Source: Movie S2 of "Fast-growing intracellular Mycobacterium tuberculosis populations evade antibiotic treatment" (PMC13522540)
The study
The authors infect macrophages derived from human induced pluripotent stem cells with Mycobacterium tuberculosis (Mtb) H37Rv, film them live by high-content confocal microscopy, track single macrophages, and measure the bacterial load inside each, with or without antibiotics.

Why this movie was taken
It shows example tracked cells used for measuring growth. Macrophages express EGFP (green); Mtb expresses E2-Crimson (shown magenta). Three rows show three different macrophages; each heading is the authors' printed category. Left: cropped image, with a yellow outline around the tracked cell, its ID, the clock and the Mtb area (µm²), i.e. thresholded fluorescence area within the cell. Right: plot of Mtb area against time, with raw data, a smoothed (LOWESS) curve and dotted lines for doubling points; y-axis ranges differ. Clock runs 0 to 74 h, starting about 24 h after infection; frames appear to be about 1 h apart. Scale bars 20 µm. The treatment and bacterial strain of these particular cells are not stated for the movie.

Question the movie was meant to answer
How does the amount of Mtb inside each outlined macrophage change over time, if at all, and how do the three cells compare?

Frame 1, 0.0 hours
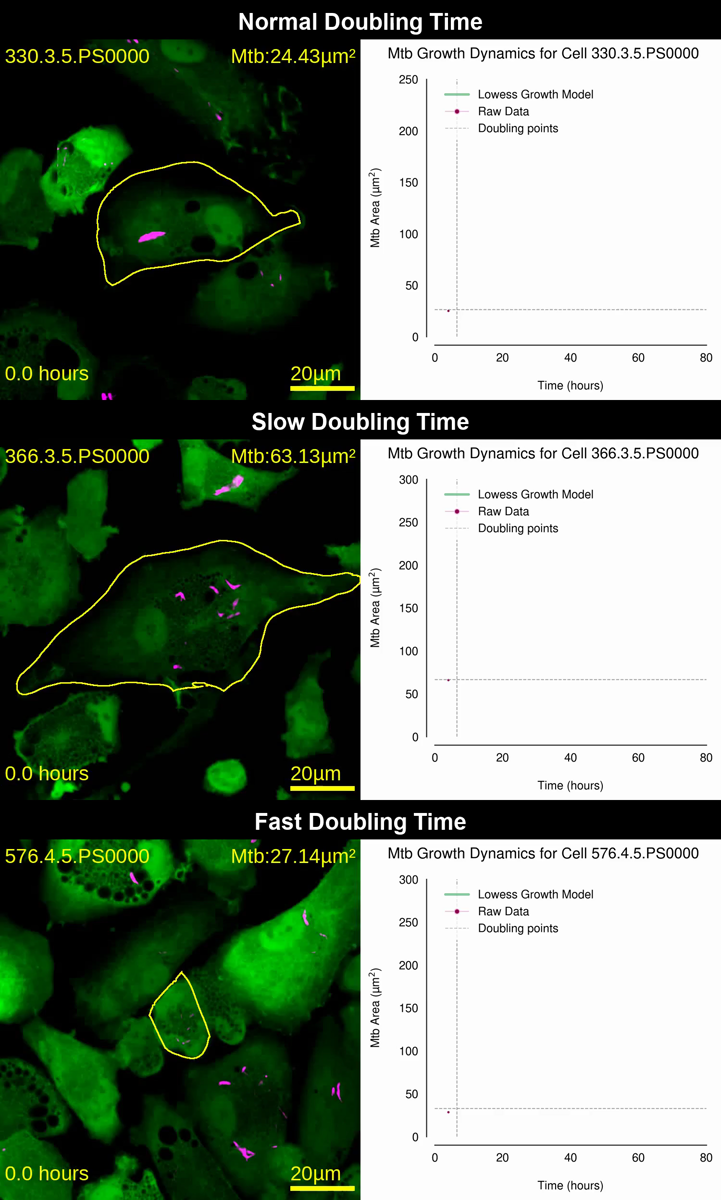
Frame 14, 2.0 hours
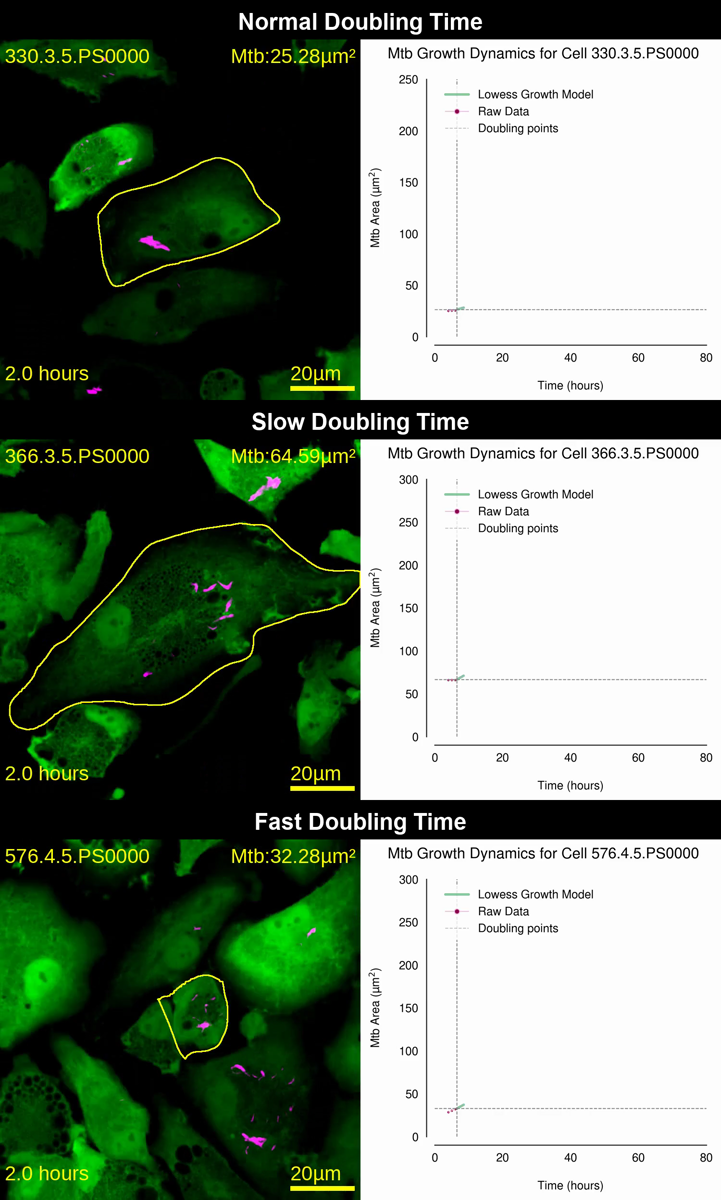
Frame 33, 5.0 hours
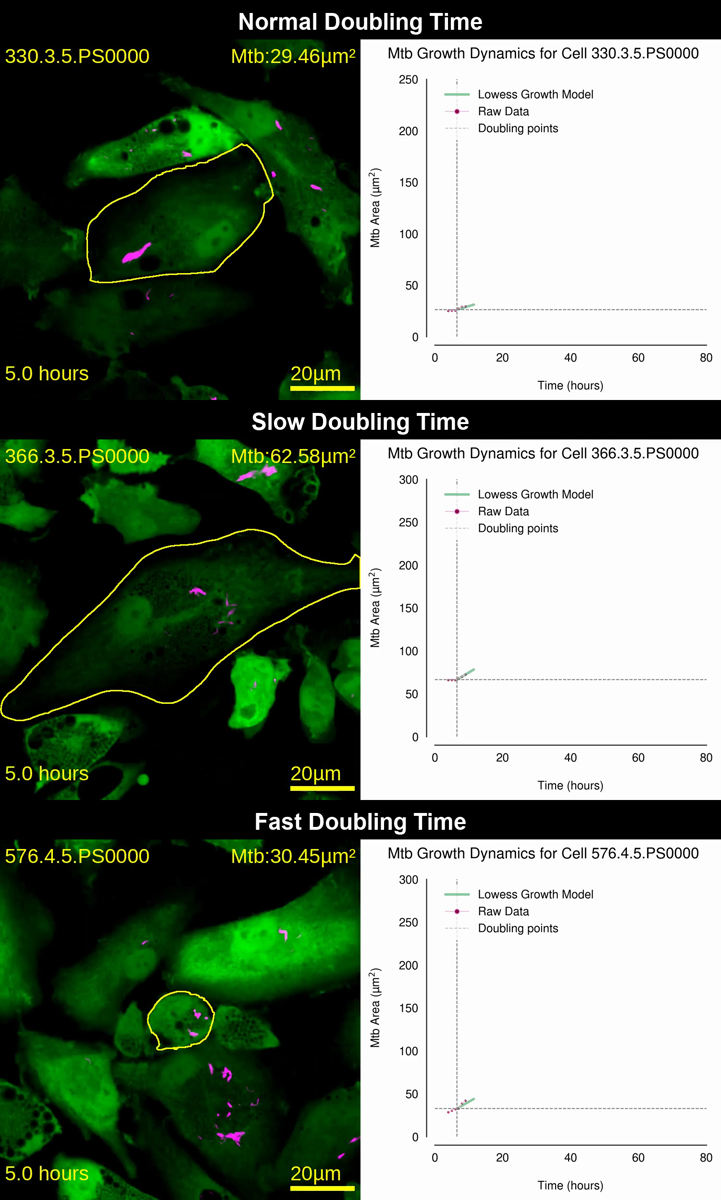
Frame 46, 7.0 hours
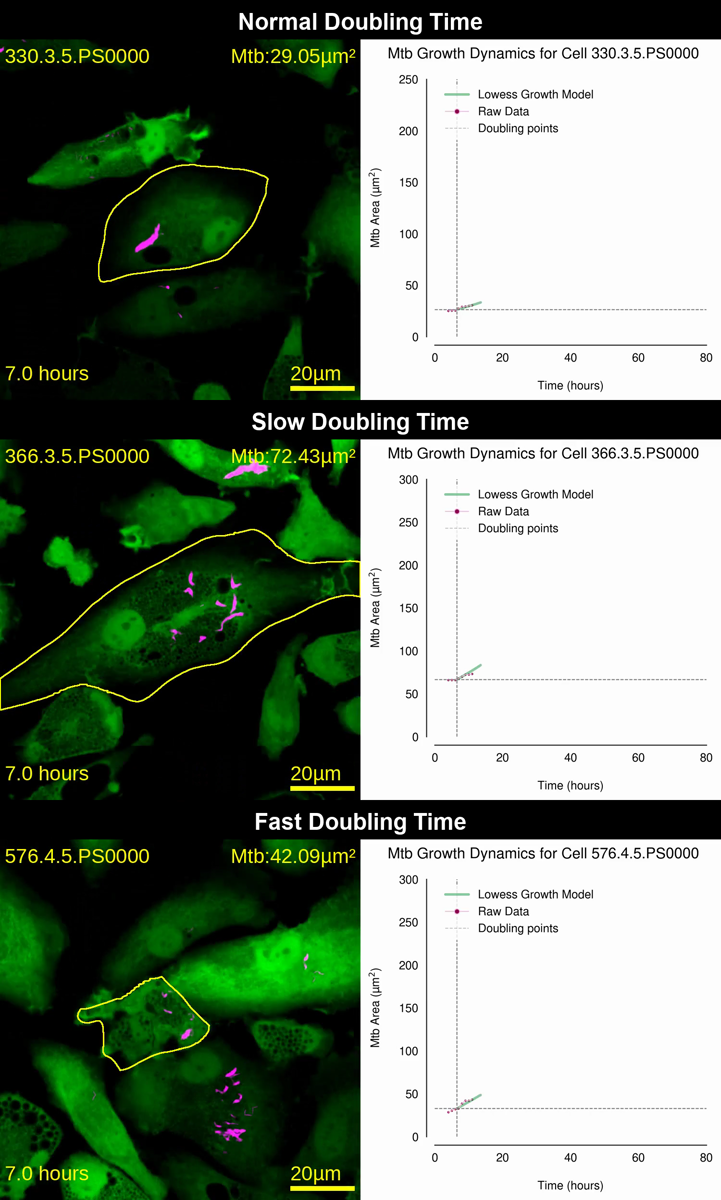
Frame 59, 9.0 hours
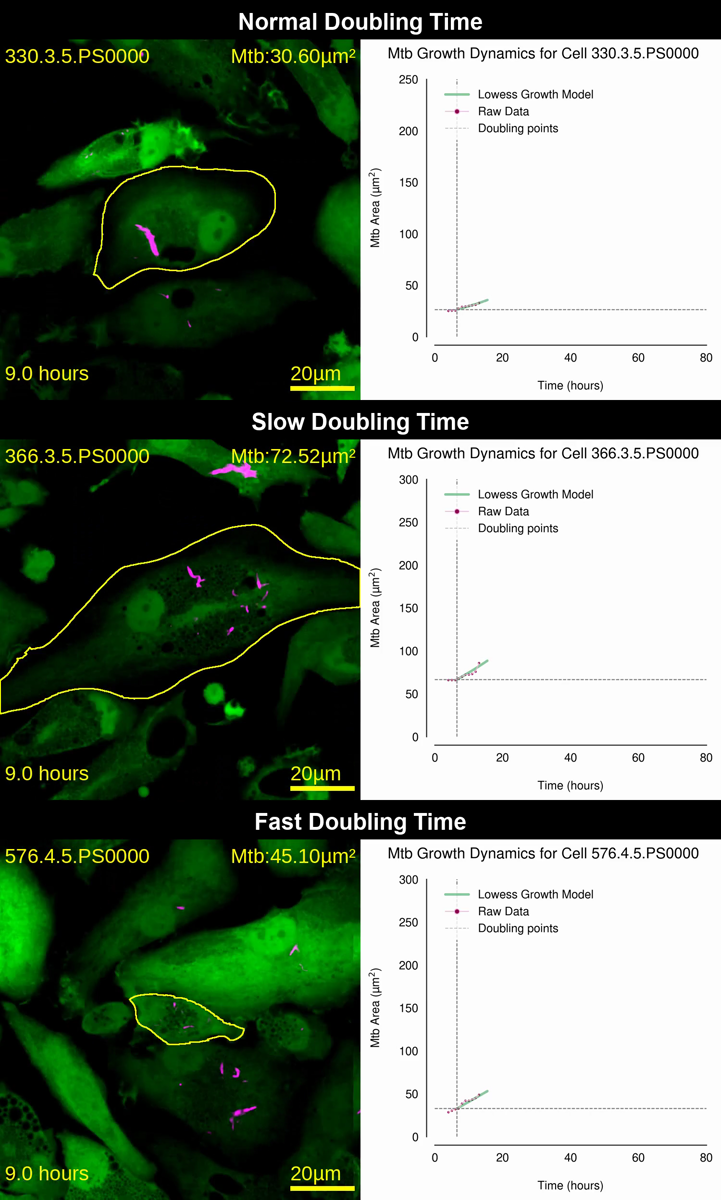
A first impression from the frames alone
One rod in a living neighbour barely multiplies for 74 h while bacilli in the adjoining host rise about 8-fold. Seen: a dim, spread neighbour shows a single short rod in frame after frame. The rod is somewhat longer around 55-56 h (frames 353-360), and a second small rod appears nearby from then to the end. That is at most about one visible doubling in 74 h, while the touching outlined host goes from 27 to 226 µm². Both cells keep their EGFP and move. Inference: adjoining macrophages may differ greatly in permissiveness, or this founder may have been dormant and divided late. Either would lie far outside the printed slow/normal/fast range and would be missed if only well-loaded cells were picked as examples. One rod in one visible plane cannot exclude hidden bacilli.

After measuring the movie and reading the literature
Lone rod in neighbouring macrophage probably grows slowly
In one macrophage beside a heavily infected one, a single tuberculosis rod that looks almost unchanged lengthens about twofold and gains up to fourfold area over three days, which is slow to average growth for this experiment and not evidence of a dormant bacterium.

First, what could not be tested: the z-stack of this cell, any reporter of division or activity, and growth against starting load across many lone-rod hosts. The evidence is one rod in one cell of one movie. Neither opened companion movie can repeat it.

The first reader saw a dim macrophage holding one short rod for 74 hours beside a host whose bacteria rose eightfold, and proposed a strongly restrictive neighbour or a dormant founder that divided late.

The cell and rod are there, measurable at 69 of 75 time points. By length the reader's 'about one doubling' is nearly right: 2.5 to 5.4 µm, 2.2-fold. Area rises 3.7-fold and summed signal 4.3-fold, part of it inflated by brightness and display saturation. The gain is spread over the film, not confined to 55 h. A second small rod appears near 43-45 h.

Some measurements cut against simple steady growth. Length is flat for the first 20 h while area and signal rise; points of matched brightness give a 77 h length doubling; length slows after 45 h. I therefore bracket the doubling at about 35-77 h. A short early pause in elongation remains possible; lasting dormancy is unlikely, because all three measures rise by 30 h.

The contrast with the host is real. Measured the same way, visible host bacteria double every 19.8 h and the rod's area every 38.4 h. But the picture omits bacteria: host magenta is often far below the printed area. Three slices were taken, so hidden rods in the neighbour cannot be excluded. Whether host or bacterium sets the difference is untested. Another light neighbour also grows slowly.

The paper does not discuss this cell, but it covers the class. Of 3,369 untreated macrophages, 528 were infected without measurable growth and 1,159 had minor growth, and the authors say they focused on the most permissive hosts. Untreated doubling times run from <10 to >70 h, and small starting areas span that range. Supplementary Fig. S4A puts average growth of untreated wells near 3.7-fold in 74 h, about the rod's area gain. If this field was untreated, the rod is near average and the outlined host is the exception.

Nearest in print, a lung-on-chip study reports robust and attenuated growth in close proximity; mouse macrophages show <20 h to >168 h doubling, tied to iNOS; human macrophages split into restrictive and permissive groups. What is left is one more example, not a new phenomenon.

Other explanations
Not all exclusive of the main reading.
(1) Macrophage permissiveness differs between the two cells (about 35%, untested). For: same-method rates differ about 2-fold (19.8 against 38.4 h). Against: 1 pair of cells, no host marker, and a bacterial cause fits equally. Another light neighbour, the bright cell to the right, also grows slowly (5.9 to 13.2 µm² visible, fitted doubling 76 h).
(2) Dormant founder dividing late (about 5%). For: flat length for the first 20 h. Against: area and signal rise in that same window, and length rises clearly by 30 h. A short early pause in elongation is not excluded.
(3) Hidden bacilli in other planes (about 15%). The display misses much of the host's counted area and three slices were taken. The small late rod could have been out of plane or taken up.
(4) Growth is only a focus, brightness or saturation effect (about 5%). Part of the area gain is, but length still rises in matched-brightness points (16 points, interval above zero).
(5) Different rods at different times (about 5%). Positions were seeded by hand; hourly frames show one rod in the same cell.

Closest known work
Nearest: PMC7735758 (passages opened), lung-on-chip with Mtb. It reports a non-growing fraction with doubling >168 h and says robust and attenuated growth 'can occur in close proximity to each other'. Same: unlike growth in nearby hosts. Differs: mouse lung-on-chip, no lone-rod neighbour in human iPSDM.
PMC9600446 (passages opened): Mtb in mouse macrophages, median doubling 27.8 h, examples >168 h and <20 h, linked to iNOS. Same spread; differs in species, and has a tested cause.
PMC6536549 (passages opened): restrictive and permissive human macrophages, GM-CSF signalling; viability reporter, not a neighbour film.
PMC13522540 (source, opened): same data; reports the no-growth, minor-growth and slow classes.
PMC5319838 (abstract opening only): human macrophages, aggregates and host death.
Left as new: only this one unlabelled cell as an example.

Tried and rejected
Automatic listing of magenta objects mixed in host bacilli, so positions were hand-seeded. My first draft said the two hosts differ only 1.5- to 2-fold in rate and gave a 35-55 h bracket with no early pause. The same-method test gave about 2-fold, and the early-window and matched-brightness tests gave flat early length and 77 h, so the bracket was widened and the early claim narrowed. Visible host area was tried as a calibration and failed, disagreeing with the printed area by a varying factor. The lower-left spindle cell's rod mixed with other cells in the lists; no rate is claimed.

